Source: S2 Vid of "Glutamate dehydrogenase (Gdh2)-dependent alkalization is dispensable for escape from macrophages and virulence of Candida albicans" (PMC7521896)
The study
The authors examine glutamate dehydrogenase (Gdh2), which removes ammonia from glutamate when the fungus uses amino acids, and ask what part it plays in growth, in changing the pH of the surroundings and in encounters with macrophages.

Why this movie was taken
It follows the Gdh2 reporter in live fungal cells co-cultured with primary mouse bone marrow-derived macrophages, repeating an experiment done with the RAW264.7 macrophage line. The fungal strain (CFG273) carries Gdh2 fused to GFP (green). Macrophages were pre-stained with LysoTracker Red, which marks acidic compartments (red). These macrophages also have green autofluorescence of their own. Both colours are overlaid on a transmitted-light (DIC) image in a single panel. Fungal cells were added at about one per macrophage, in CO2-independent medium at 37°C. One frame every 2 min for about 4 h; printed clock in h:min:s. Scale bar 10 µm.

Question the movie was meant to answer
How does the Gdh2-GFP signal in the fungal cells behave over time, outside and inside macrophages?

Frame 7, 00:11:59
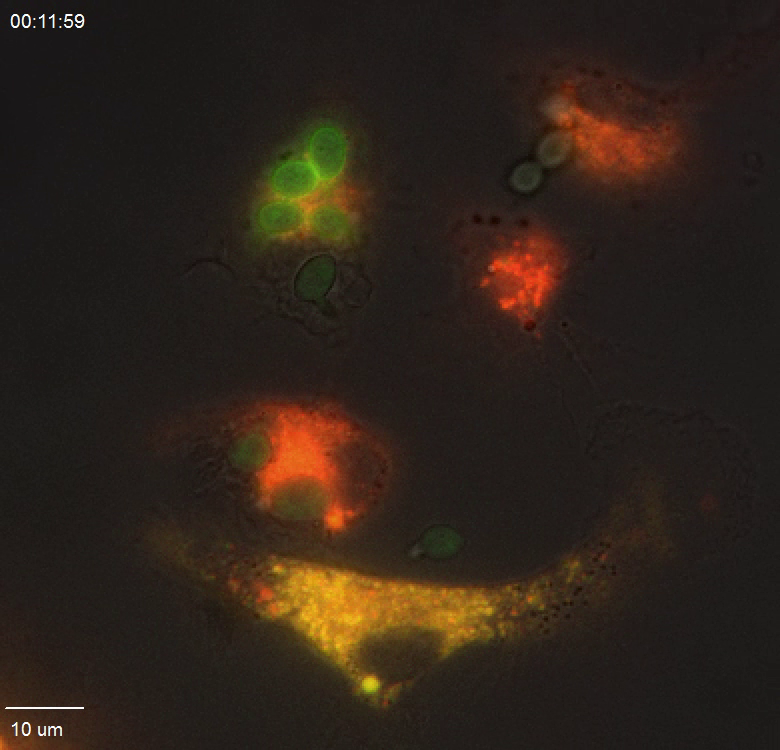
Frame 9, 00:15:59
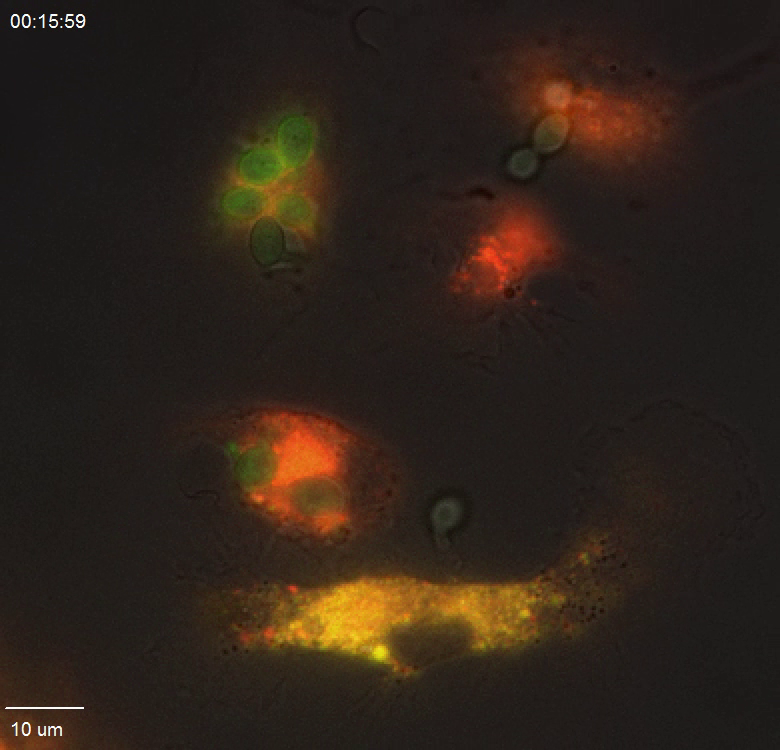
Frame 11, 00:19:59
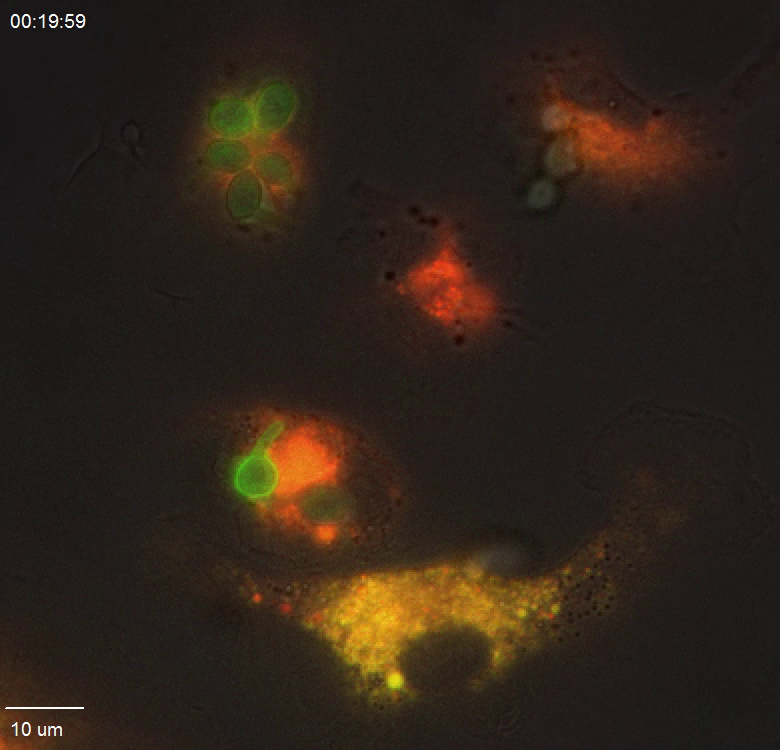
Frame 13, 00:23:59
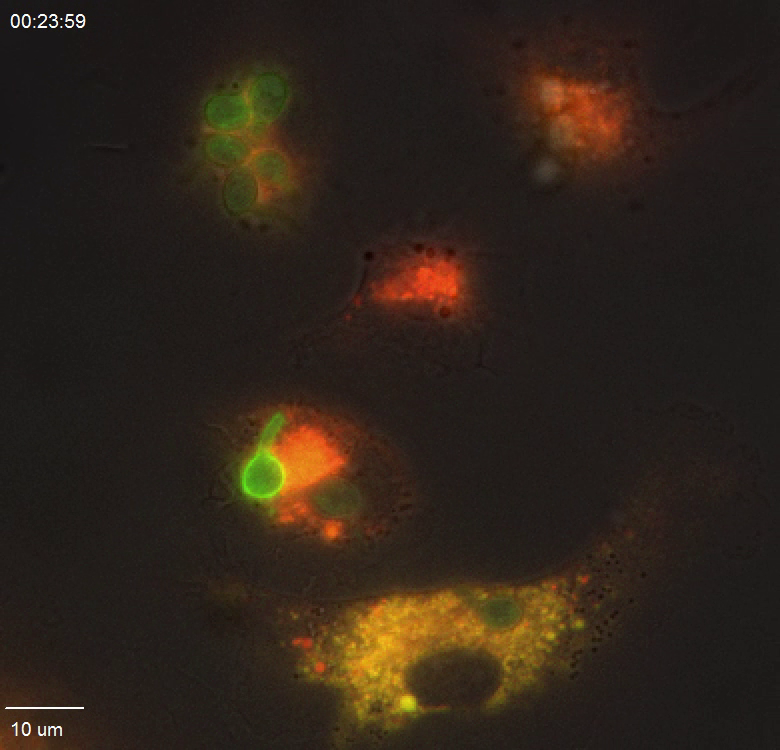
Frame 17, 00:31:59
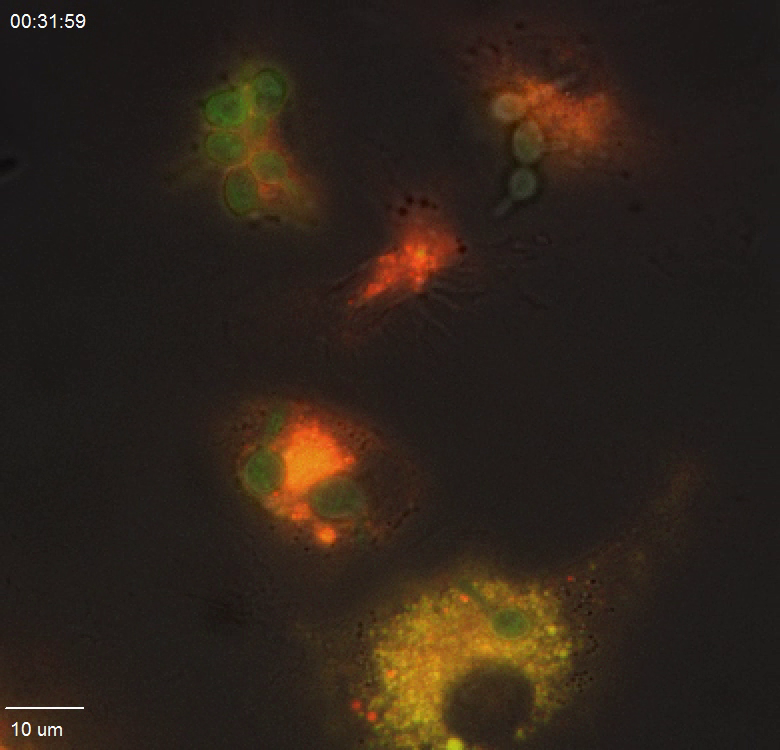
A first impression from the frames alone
Brief flare outlining a newly engulfed yeast and its germ tube. The frames show this yeast changing from dim to the brightest fungal object in the field as a smooth rim that includes the germ tube. It then falls back within about eight minutes, while its companion in the same macrophage stays dim. Summed signal including haze also rose and LysoTracker held (earlier notes), so defocus alone is unlikely. Mitochondrial Gdh2 made and destroyed in minutes is implausible, and an even outline is an odd shape for mitochondria. Guesses: a phagosomal oxidant burst or pH step altering GFP or flavin fluorescence, or fluorescent host membrane or fluid sealed tightly round the wall.

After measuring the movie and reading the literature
Some engulfed yeast flash green, then dim
In two movies, 2 of 6 yeasts seen being swallowed by a macrophage lit up minutes later with a smooth green outline that then faded within minutes, which is too fast and the wrong shape for a newly made mitochondrial enzyme, although what is glowing was not tested.

First, what is missing. There is no untagged yeast with dye, no tagged yeast in the same setting without dye, no z-stack and no pH or oxidant probe. The cause of the flare is therefore untested.

The observation holds. A newly engulfed yeast gains a smooth green outline, germ tube included, over about eight minutes and loses most of it in two to four. Its rim goes from under 40 to 162 and back to 40; green summed over cell and haze rises 3.7-fold (16). Its companion, the macrophage's red mass and the DIC sharpness stay flat (23). Red at the yeast's edge also rises, and outlasts the green (16).

It is not universal. In frames 1-16, 3 of 7 engulfed yeasts flare, two of them by eye only (2). Counting yeasts whose uptake is seen, 1 of 3 flares here and 1 of 3 in the RAW264.7 movie (24, 25): 2 of 6. Most yeasts in the same dye do not flare.

In the RAW movie, the outline of cell 1 disappears in one 1.5 min interval, leaving a patchy interior and orange puncta (25, 37). This suggests two pools of green. But sharpness fell at that moment and boxed red fell 22% (32, 37), so focus contributes to an unknown degree. Of four sudden drops checked in that movie, two came without loss of sharpness and two with it (32). Red did not rise with that flare, unlike in the main movie.

The flare is unlikely to be newly made enzyme. The paper's confocal images put Gdh2-GFP in discrete mitochondria (20), and the protein would have to appear and vanish in minutes. I favour a fluorophore in the narrow space round the yeast or on its wall, perhaps LysoTracker-derived, since the dye was in the medium and no wash is described (12). This is inference at about even odds: three searches found no report of that conversion (14, 30, 38). GFP responding to pH or oxidants remains a serious rival.

The nearest paper I opened shows repeated pH flashes and dye loss in Candida phagosomes, at three hours with long hyphae (35, 39). The earlier green outline is what remains as new.

The source paper shows the event unremarked. Fig 4B's 27-minute panel appears to be the RAW flare (13), presented as induction; the authors told reviewers that dimming was focal shift (28) and that S2 brightens at 20-40 minutes (21). Fig 4C's RFP-normalised induction stands apart, so the conclusion is not overturned; the time course taken from these two movies is in doubt. The dye-free movie S3 is too coarse to serve as a negative (32, 37).

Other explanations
(1) Fungal GFP or flavin responding to phagosomal pH or oxidant, about 25%. For: fast and reversible; Westman shows rapid phagosomal pH changes. Against: smooth outline of yeast and tube; but widefield blur of cortical mitochondria could look like this, and no movie separates the two. (2) Focus or shape shift of a constant signal, the authors' explanation for dimming (28), about 15%. For: single plane; of 4 sudden S1 drops checked, 2 (34-35, 65-66) coincide with lower sharpness and 2 (71-72, 97-98) do not (32); cell 1 also falls at 65-67 together with cell 3 (24). Against: in S2 the haze-inclusive sum rises x3.7 with companion and DIC flat (16, 23). (3) Host membrane, actin or autofluorescence round the phagosome, about 7%. For: ring, green dots beside the yeast. Against: no host reporter; RAW cells are not notably green yet have a strong flare. (4) New Gdh2 made and lost, about 3% for the flare. Against: speed and shape. The RFP-normalised induction in Fig 4C is separate and may be real.

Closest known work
Nearest opened: PMC6134096 (Westman 2018). RAW-cell phagosomes with C. albicans show rapid repeated pH flashes (up to 6) and loss of sulforhodamine, read as tears and repair. Same: abrupt, sometimes repeated change at single fungal phagosomes. Differs: measured pH, at 3 h with long hyphae; here an unidentified green outline 10-20 min after uptake, no pH measurement. What is left as new: a fast outline flare in 2 of 6 yeasts with seen uptake, in two LysoTracker/Gdh2-GFP movies, one of them used as evidence of enzyme induction. Not opened: PMC7713255, PMC8755444 (membrane repair), PMC4324242, PMC4363425 (phagosome maturation). A 2007 report of LysoTracker Red turning green is from memory only and was not found.

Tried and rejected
Whole-field focus, exposure or splice step in S2: rejected by companion, red and DIC measures (23); cell-local focus not excluded. Pure red bleed-through: rejected, rim green gain is 4-7 times red gain (37). Fungal death: not supported, the yeasts go on to filament by eye. Spike detector (32): top S2 hit was a bead-like vesicle at frame 40 (124), then the flare (99) and cluster (62); S1 flare scored 82 but moving external yeasts scored up to 35 and S3 movement or overlap up to 64. It is therefore not specific, cannot be used for counting, and its empty S3 result is not evidence of absence. Earlier thought that S1 shows fill-and-collapse cycles was narrowed: later peaks (frames 40, 50, 60, 64) may include focus changes.

